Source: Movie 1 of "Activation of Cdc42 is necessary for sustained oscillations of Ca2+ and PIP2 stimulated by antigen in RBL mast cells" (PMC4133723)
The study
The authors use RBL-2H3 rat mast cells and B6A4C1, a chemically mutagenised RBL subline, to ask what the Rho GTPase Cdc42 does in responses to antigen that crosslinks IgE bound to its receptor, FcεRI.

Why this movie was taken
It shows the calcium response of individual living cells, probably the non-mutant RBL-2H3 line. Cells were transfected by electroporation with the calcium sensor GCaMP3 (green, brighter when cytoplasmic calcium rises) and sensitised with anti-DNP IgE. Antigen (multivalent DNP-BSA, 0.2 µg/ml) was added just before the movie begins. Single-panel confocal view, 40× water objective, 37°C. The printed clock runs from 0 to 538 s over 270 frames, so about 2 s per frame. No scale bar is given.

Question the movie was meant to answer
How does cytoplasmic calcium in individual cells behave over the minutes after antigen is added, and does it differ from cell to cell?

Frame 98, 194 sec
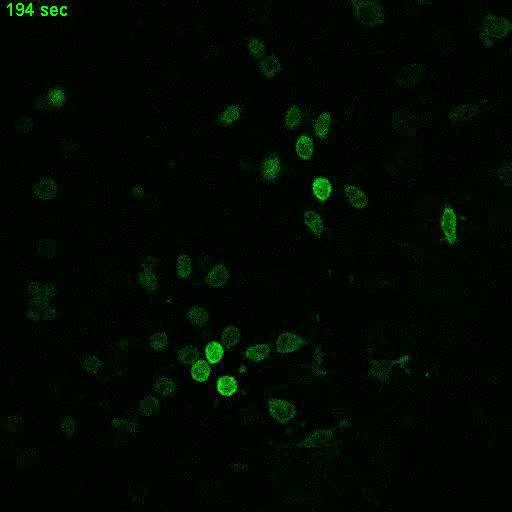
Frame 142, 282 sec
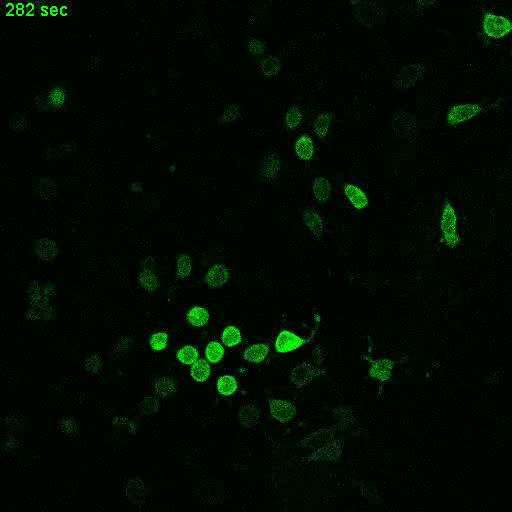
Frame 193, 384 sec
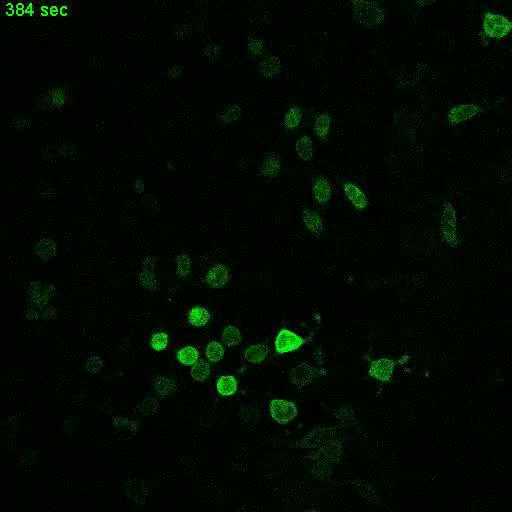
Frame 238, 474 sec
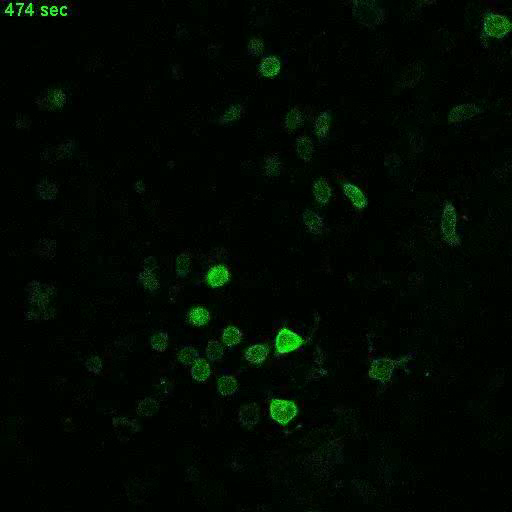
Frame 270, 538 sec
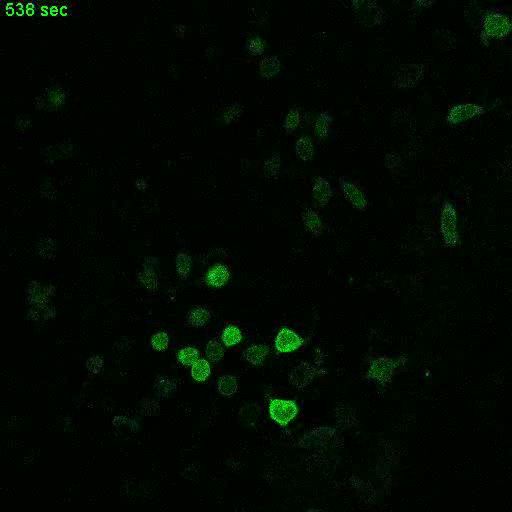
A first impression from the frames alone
Calcium elevations lengthen while the off time between later ones stays nearly fixed. Seen: in the kymograph, the cell's first three elevations are brief (near frames 111-115, 136-140 and 152-155). Later ones lengthen irregularly, to roughly frames 193-208 and 227-250. From about frame 163, most dips between them last a similar 6-7 frames (12-14 s), and the dip near 208-215 is only partial. Known: in IP3-driven oscillations, release, store refilling and IP3-receptor recovery can set separate time constants. Inference: growing entry or IP3 may prolong each on phase, while a fairly constant recovery or clearance step sets the off phase. A simple rise in oscillation frequency would shorten the whole cycle instead. The notes describe broadening but not this asymmetry. It is one cell, with times read from a kymograph.

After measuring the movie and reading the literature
Calcium pulses lengthen while late gaps stay similar
In one mast cell, calcium pulses became longer and more variable while its five later gaps stayed near 12 seconds; most late-responding cells in the same field showed a looser version at half height, early-responding cells did not, and the cause was not tested.

A mast cell stimulated by antigen can keep its calcium high for longer, or return to high calcium sooner. The first reader suggested that one cell does the former, with a fixed recovery gap. No experiment here blocks calcium entry or measures IP3 or stores, so the cause is untested.

In that cell the pattern is seen, with limits. At half height, three early pulses last 7-8 s, then 20, 15, 33, 14 and 46 s; the gaps shrink from 42 to 15 s and then stay at 9-14 s. The five late gaps vary less than the five late pulses (CV 0.15 against 0.54; p=0.019, uncorrected for selection). Movement, saturation and line sampling do not explain it. But gap CV is 0.47 at both 30% and 60% thresholds, and the longest pulse contains a partial dip; splitting there gives p=0.075. Lengthening is a step into an irregular regime.

Across late-responding cells, off SD is below on SD in 9 of 11 at half height, but only 7 of 12 at 60% and 70% (p=0.27 and 0.85). Measured on each dip's own scale the count is 8 or 9 of 12 (p=0.11 or 0.042). Internal dips occur in 9 of their 16 longest pulses, so merged cycles explain part of the effect. The firmer result is the trend: with an amplitude-following threshold, pulses lengthen over cycles in 12 of 12 late-onset cells and gaps lengthen in 3. Early-onset cells differ: gaps lengthen in 12 of 16 and pulses in 2. Their variance comparison depends on the dip criterion (1, 6 or 9 of 16). Late-onset cells lie almost entirely lower in the field and are brighter, so onset, position and sensor level cannot be separated. The mutant movie lacks trains of full broad pulses and cannot test this.

The best explanation, inferred at about 50%, is an ordinary oscillator entering a broad-spike regime. A fixed recovery clock with entry-prolonged pulses is about 15%. A calcium-free cell in Fig. 4C also has a longer second pulse.

The paper counts peaks above half maximum, yet Fig. 4A, D and F plot broad pulses cut by brief dips; Figs 2, 3, 6, 7 and the supplement add no durations. The nearest paper opened models narrow-to-broad switching within a trace in HEK293 cells. What remains new is a duration split in antigen-stimulated RBL cells, from one movie: a modest new case of a known kind.

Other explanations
(1) Incomplete dips merged by the threshold: one rhythm with variable trough depth. For: 9 of 16 elevations of 24 s or more in the 12 late-onset cells hold a detected internal dip; cell 2 weakens to p=0.075 when split; asymmetry is absent at 60-70% height. Against: 7 of 16 hold none, including cell 2's 32 s one; own-scale dips keep the direction in 8-9 of 12; cell 2's late peak intervals range 22-42 s. About 35% as main cause; it certainly contributes.
(2) Indicator compression: GCaMP3 flattening at high Ca2+ could lengthen apparent on time. For: near-identical ceilings in cell 2 (102-110); late-onset cells are brighter. Against: pixels unsaturated and sags resolved. No calibration, so untested. About 10%.
(3) One striking cell chosen from a kymograph. For: p=0.019 is uncorrected; early-onset cells disagree (5/16). Against: 9/11 late-onset cells agree at half height. About 5% for the late-onset group; a strong objection to generality.
(4) Movement, focus or neighbour bleed. Against in cell 2: halves agree, little drift, isolated. Not checked cell by cell elsewhere. Under 2% for cell 2.

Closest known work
Nearest: PMC12341962 (passages read): HEK293 lacking STIM1/2; thin spikes become broad oscillations within one trace, explained by Ca2+ feedback on IP3. Same: narrow-to-broad switch in one cell. Differs: cell type, carbachol, no store-operated entry, no fixed-gap measurement in the passages read.
PMC4133723 (source, opened): same cells and sensor; plots broad elevations and brief dips but counts peaks only.
PMC5021255 (passages read): review; spike duration and shape as features besides frequency; RBL-1 cells where MCU knockdown broadens spikes; pig eggs where extra STIM1/Orai1 broadens them. No antigen, no on/off partition in passages read.
PMC4653679 (passages read): mesothelial cells; half-width rises when membrane flux is blocked; discusses refilling setting interspike time.
PMC4086884 (keyword search gave no passage): RBL-1 LTC4/MCU; known here only from the review.
Left as new: only the on/off partition in antigen-stimulated RBL cells, from one movie.

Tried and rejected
Strictly constant off time: rejected (42 to 9 s in cell 2; off CV about 0.35 across late-onset cells). Steady lengthening of late pulses in cell 2: rejected (20, 15, 33, 14, 46 s). Fixed whole-cycle period in cell 2: rejected (22-42 s late). Movement, saturation and repeated frames in cell 2: rejected. Off-time lengthening in early-onset cells as only an effect of a fixed threshold on fading peaks: tested with an amplitude-following threshold; still rises in 12/16. On time setting the period in general: not supported; median rank correlation of period with on 0.60 and off 0.64 in late-onset cells, 0.01 and 0.64 in early-onset cells, though 1.0 and -0.2 in cell 2. Movie 2 as matched control: not usable.

